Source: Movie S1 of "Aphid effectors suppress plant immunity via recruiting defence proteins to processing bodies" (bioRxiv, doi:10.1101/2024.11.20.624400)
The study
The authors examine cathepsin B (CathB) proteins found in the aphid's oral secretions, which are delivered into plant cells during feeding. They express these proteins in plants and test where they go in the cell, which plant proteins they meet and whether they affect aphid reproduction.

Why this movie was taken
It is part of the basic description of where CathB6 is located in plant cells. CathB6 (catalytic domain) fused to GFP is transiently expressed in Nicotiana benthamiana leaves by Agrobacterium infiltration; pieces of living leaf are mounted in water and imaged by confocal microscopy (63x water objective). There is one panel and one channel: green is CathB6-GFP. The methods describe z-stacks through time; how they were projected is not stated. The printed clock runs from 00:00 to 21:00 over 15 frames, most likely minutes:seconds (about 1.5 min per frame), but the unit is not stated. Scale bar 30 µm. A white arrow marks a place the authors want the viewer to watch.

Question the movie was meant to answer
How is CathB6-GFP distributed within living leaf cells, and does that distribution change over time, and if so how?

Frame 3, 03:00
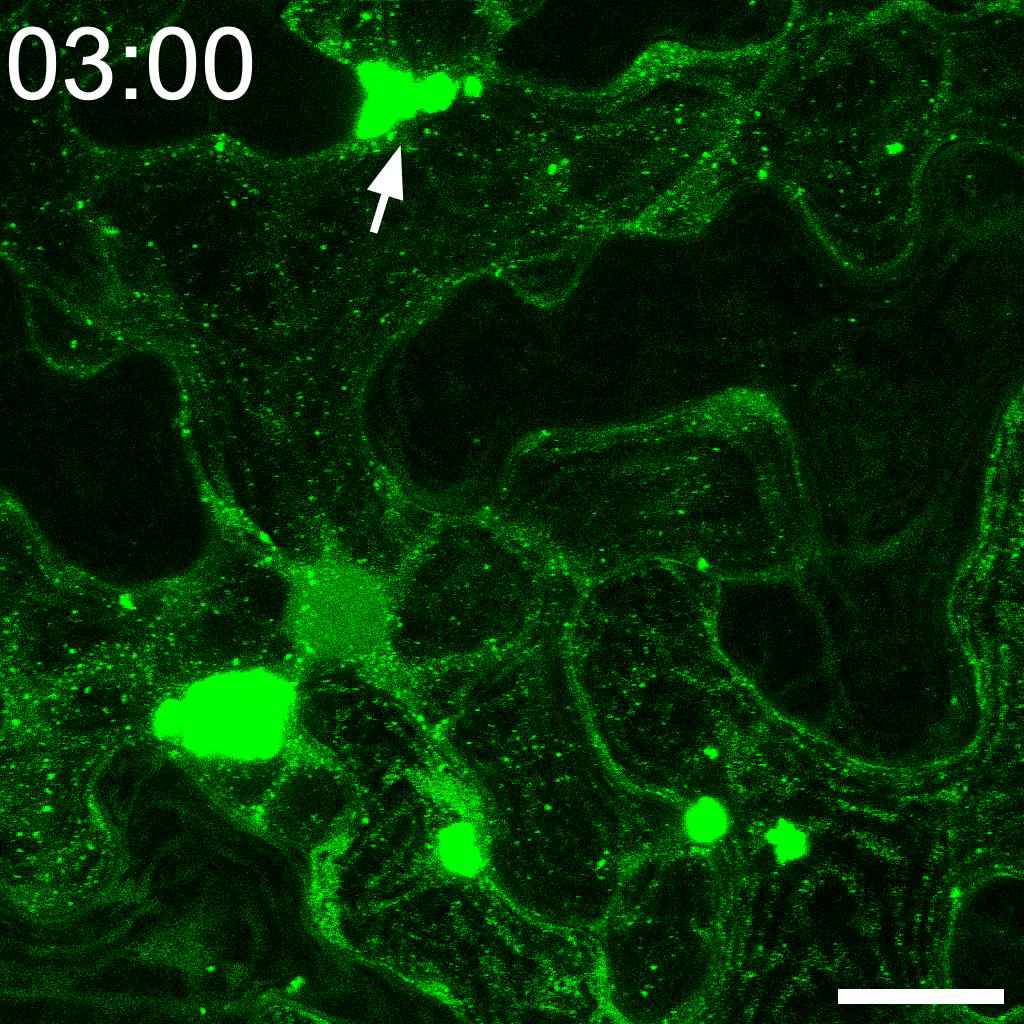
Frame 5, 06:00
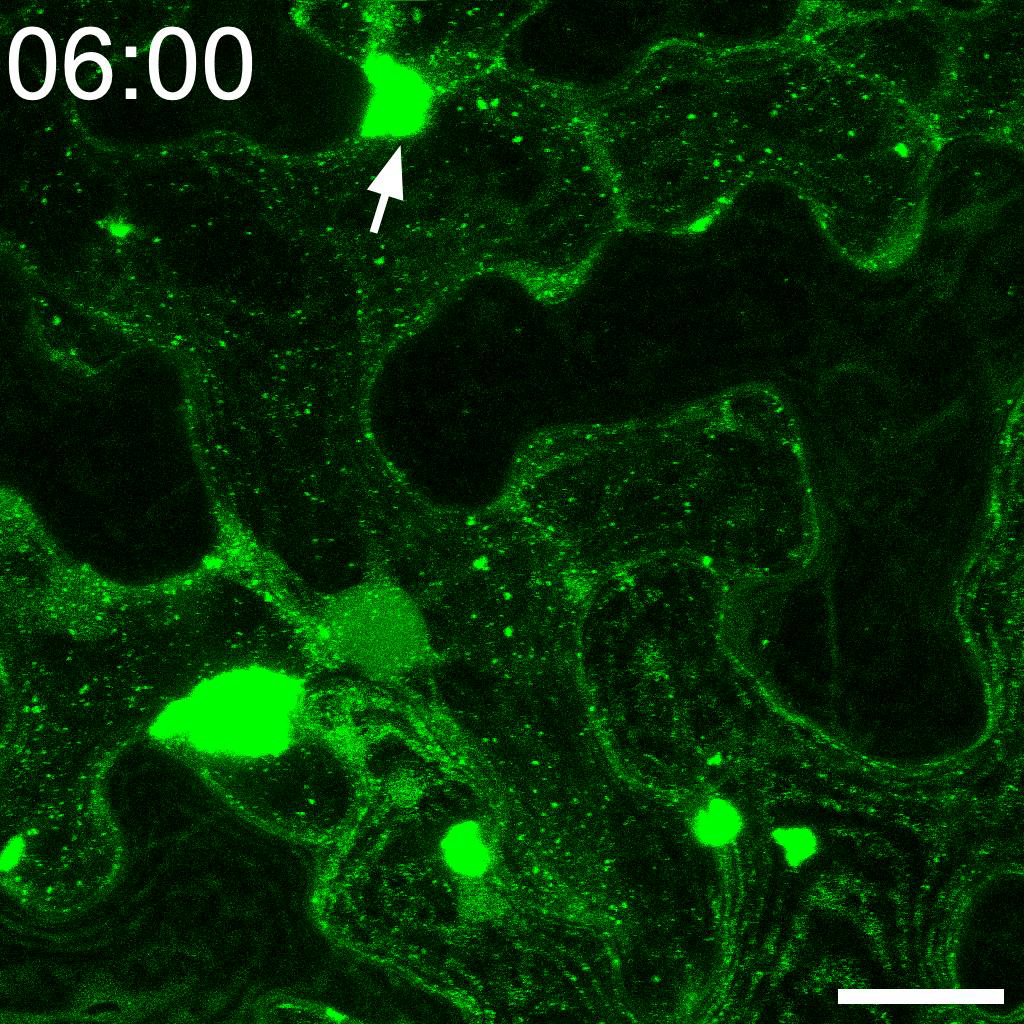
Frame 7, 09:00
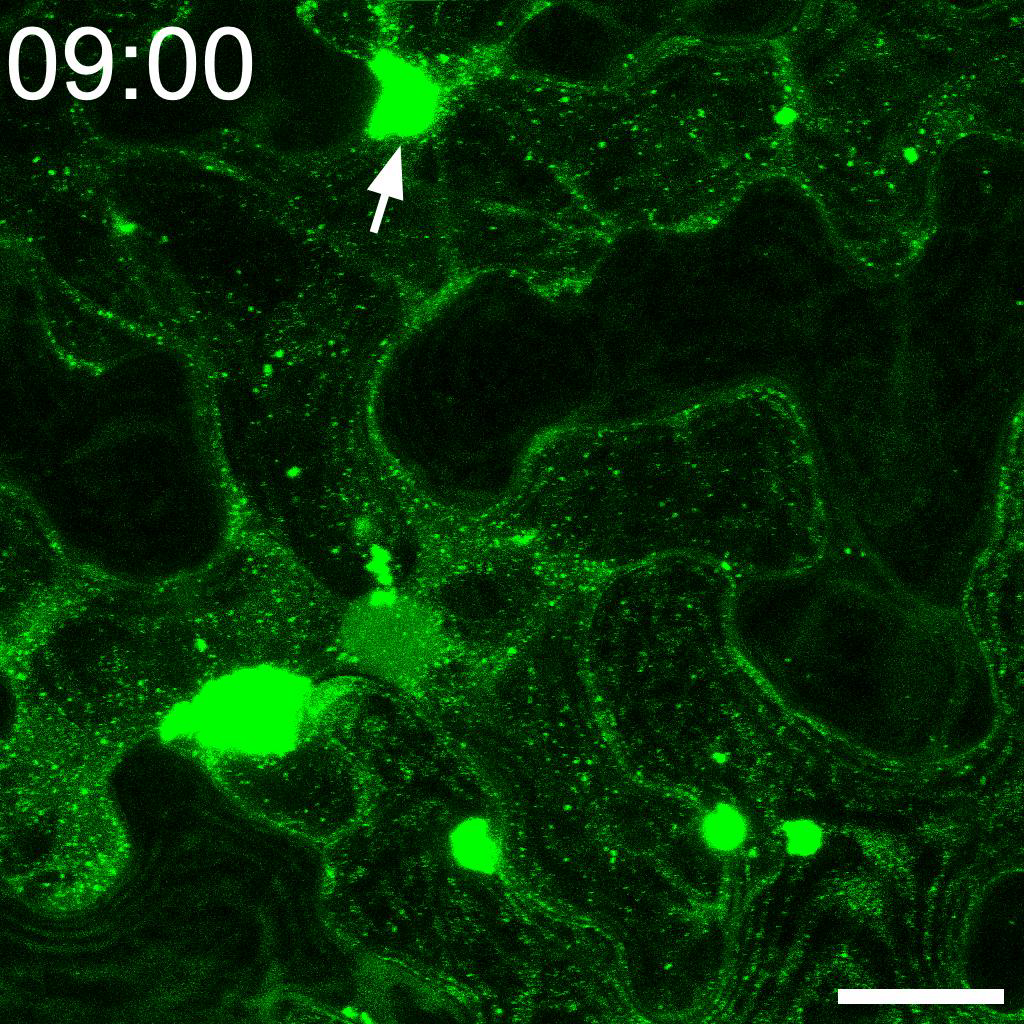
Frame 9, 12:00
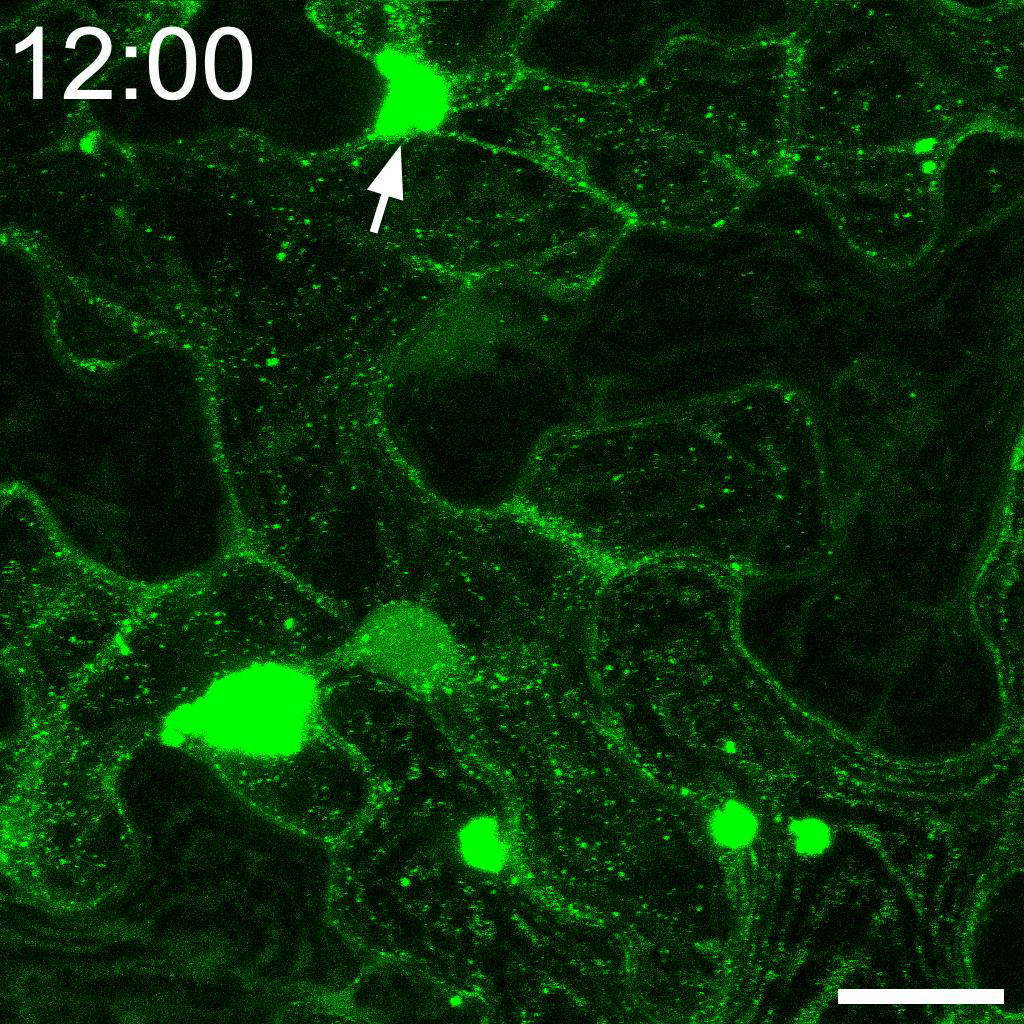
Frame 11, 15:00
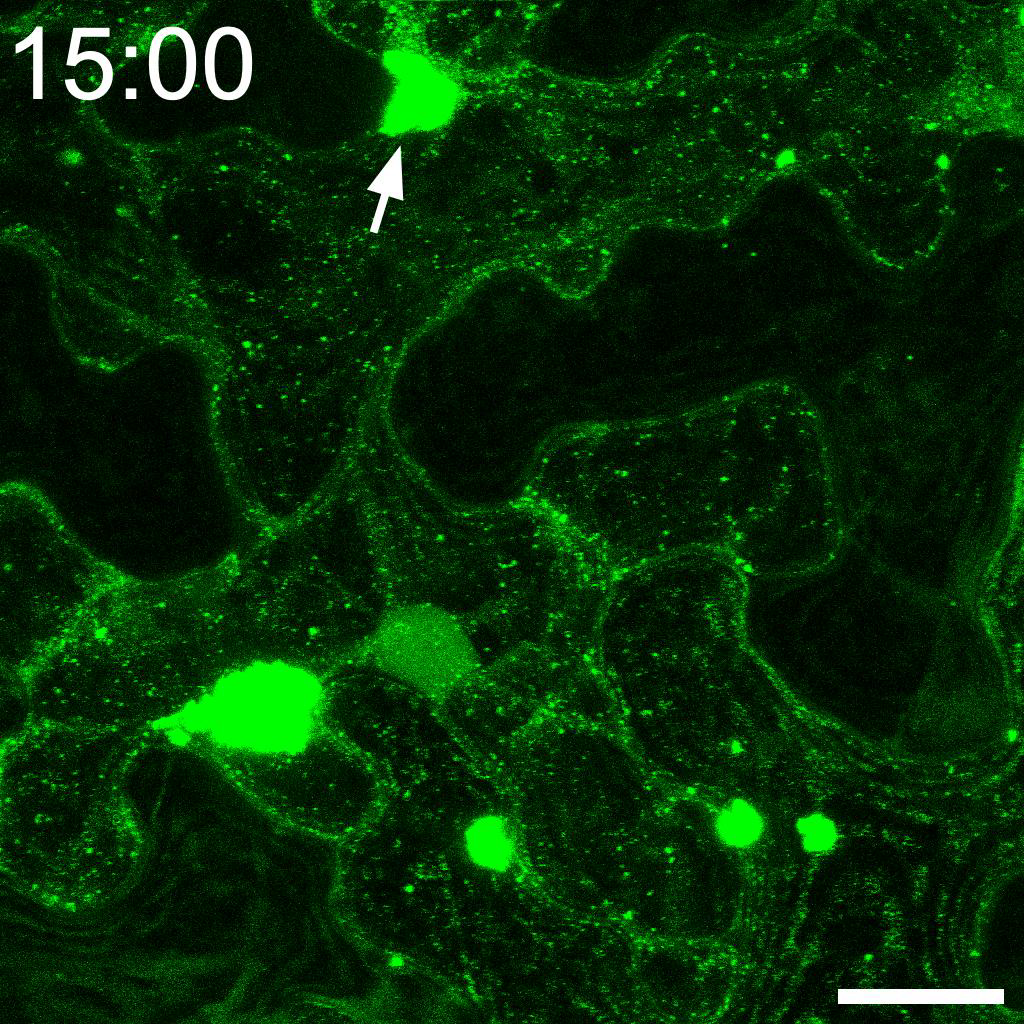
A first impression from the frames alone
The arrowed body absorbs a knob within minutes, yet the product stays angular for 15 minutes. Frames and earlier measurements: a knob 6 to 7 µm wide at 03:00 broadens by 04:30 and is part of one compact body by 06:00, whose projected area stays above its starting value. Inference: if the knob relaxed as liquid, 90 to 180 s over about 6 µm gives roughly 15 to 30 s per µm, so an unconstrained body 12 to 16 µm long should round within several minutes. It does not. Either walls, vacuole or strands hold its shape, or it is not a simple liquid: perhaps a viscoelastic or ageing condensate, or a packed cluster of compartments that accepted one more member. Saturation hides whether contents mixed.

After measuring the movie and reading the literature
A bright body gains a knob, staying angular
In one leaf cell, a large bright body of aphid CathB6-GFP takes up a smaller one within one or two frames and stays angular, but it was just as angular before and its hollow side faces a smooth dark boundary throughout, so its shape does not tell us whether the material is liquid or stiff.

One event in one movie was examined. It is the paper's own example of puncta fusion: Fig. 2B shows these same five frames. A knob touches the large CathB6-GFP body in frame 3, is a broad lobe in frame 4 and lies within one outline from frame 5. The area gain lasts, holds at 6 of 6 thresholds, and exceeds the change of four other bodies.

The claim 'the product stays angular' is true but weaker than it sounds. The body was equally angular before contact, and a large body with no visible merger is as irregular. Its left edge is concave in 15 of 15 frames and faces a smooth dark region. A body held against a boundary would not round, so the rounding time of a free drop does not apply. But the boundary's role is untested: there is no wall or membrane marker, and the rim could be traced clearly into both corners in only three of six frames.

I first read the open edge as rounder after the contact. That did not survive a test: only 3-7 of 11 later frames beat the better pre-contact frame, depending on threshold and arc, and bodies without a merger fluctuate too. What is seen is that the knob's bump disappears in one to three frames and the edge returns to its earlier range.

The gained patch shifts from right to lower right over frames 3-5 with both registrations and is close to the knob's own area. A flattened liquid that spreads and a separate body that stuck and slid both fit. The interior is clipped, median 254 of 255, so neither mixing nor true fusion is shown. The movie clock says 90 s per frame and the figure 2 min, so rates are uncertain.

The paper's FRAP reaches about 17% at 120 s and its unsaturated bodies are angular or spindle-shaped, which leaves stiff material open. Still images show irregular bodies in protoplasts and round ones in leaf cells, so a wall alone does not explain shape. A multiphase body is plausible from fig. S8D.

Joining or packing in a confined corner: about 40%; gel-like material: about 30%; adhesion without coalescence: about 20%; projection: about 10%. Fusion of CathB6 puncta is in the source paper, and irregular, viscoelastic and wetting condensates are in print. The shape does not separate the explanations, so the interpretation cannot be decided here.

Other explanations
1. Viscoelastic, gel-like or aged condensate, about 30%. For: slow FRAP and angular bodies, lumpy CathB3 and CathB6-RFP/DCP1 bodies, no rounding beyond the starting shape. Against: the bump vanished in 1-3 frames. Can be true together with the boundary explanation.
2. Adhesion or packing of separate units, or a multiphase body, without coalescence, about 20%. For: the lobe shifts round the edge in frames 3-5; added area 20-33 um2 in frames 5-7 is close to the knob's 30, where merging similar-shaped volumes would add only about 10 (inference from 112 and 30 um2); fig. S8D shows round DCP1 droplets packed in a VCS body. Against: a flattened liquid also adds area almost one to one; saturation hides any seam.
3. Projection or focus only, about 10%. For: projected, clipped, sparse in time; three bodies seen nearby in frame 2 are gone in frame 3; the big body also rises about 4-5%. Against: gain at 6 of 6 thresholds, located at the lobe, lasting 11 frames.

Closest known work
Nearest: PMC12266115 (opened, passages), the published version of this study: same fusion and FRAP statement. Left as new: only the description that the body was angular before, stays concave on one side, and that the added patch shifts; no mechanism.
PMC10152145 (opened, passages): fusion, fission and growth of Arabidopsis DCP1 bodies at the plasma membrane and DCP1 at cell edges; roots, no effector.
PMC10191439 (opened, passages): stress granules are viscoelastic, nonspherical, large mature ones irregular; not a plant study in the passages read.
PMC8924231 (opened, passages): simulation; bonds formed faster than coalescence leave aspherical bodies.
PMC8433588 (opened, passages): protein droplets inside plant vacuoles deform on wetting the tonoplast; not cytoplasm.
PMC8514506 (opened, passages): fusion time of viscoelastic droplets departs from the viscous model.
PMC4749346 (opened, passages): a rust effector enlarges P-bodies in N. benthamiana with EDC4.
PMC12983270 (opened, passages): review; plant P-bodies spherical or irregular, liquid-like to gel-like.

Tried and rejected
Rounding of the free edge after contact: first reported from thresholds 150 and 190, withdrawn after five thresholds, two arc widths and four control bodies. Seam inside the merged body: values 241-255, no usable contrast. Whole-field registration: drift is not uniform; frame-to-frame overlap 0.69-0.89 is partly registration error; position checked with a second reference. Brightness around the body: the two leftmost sectors stay at 30-44 grey levels in all frames, which does not identify a wall. Volume budget: thickness unknown. Relaxation speed in s per um: contact seen in one frame, frame interval 90 or 120 s.

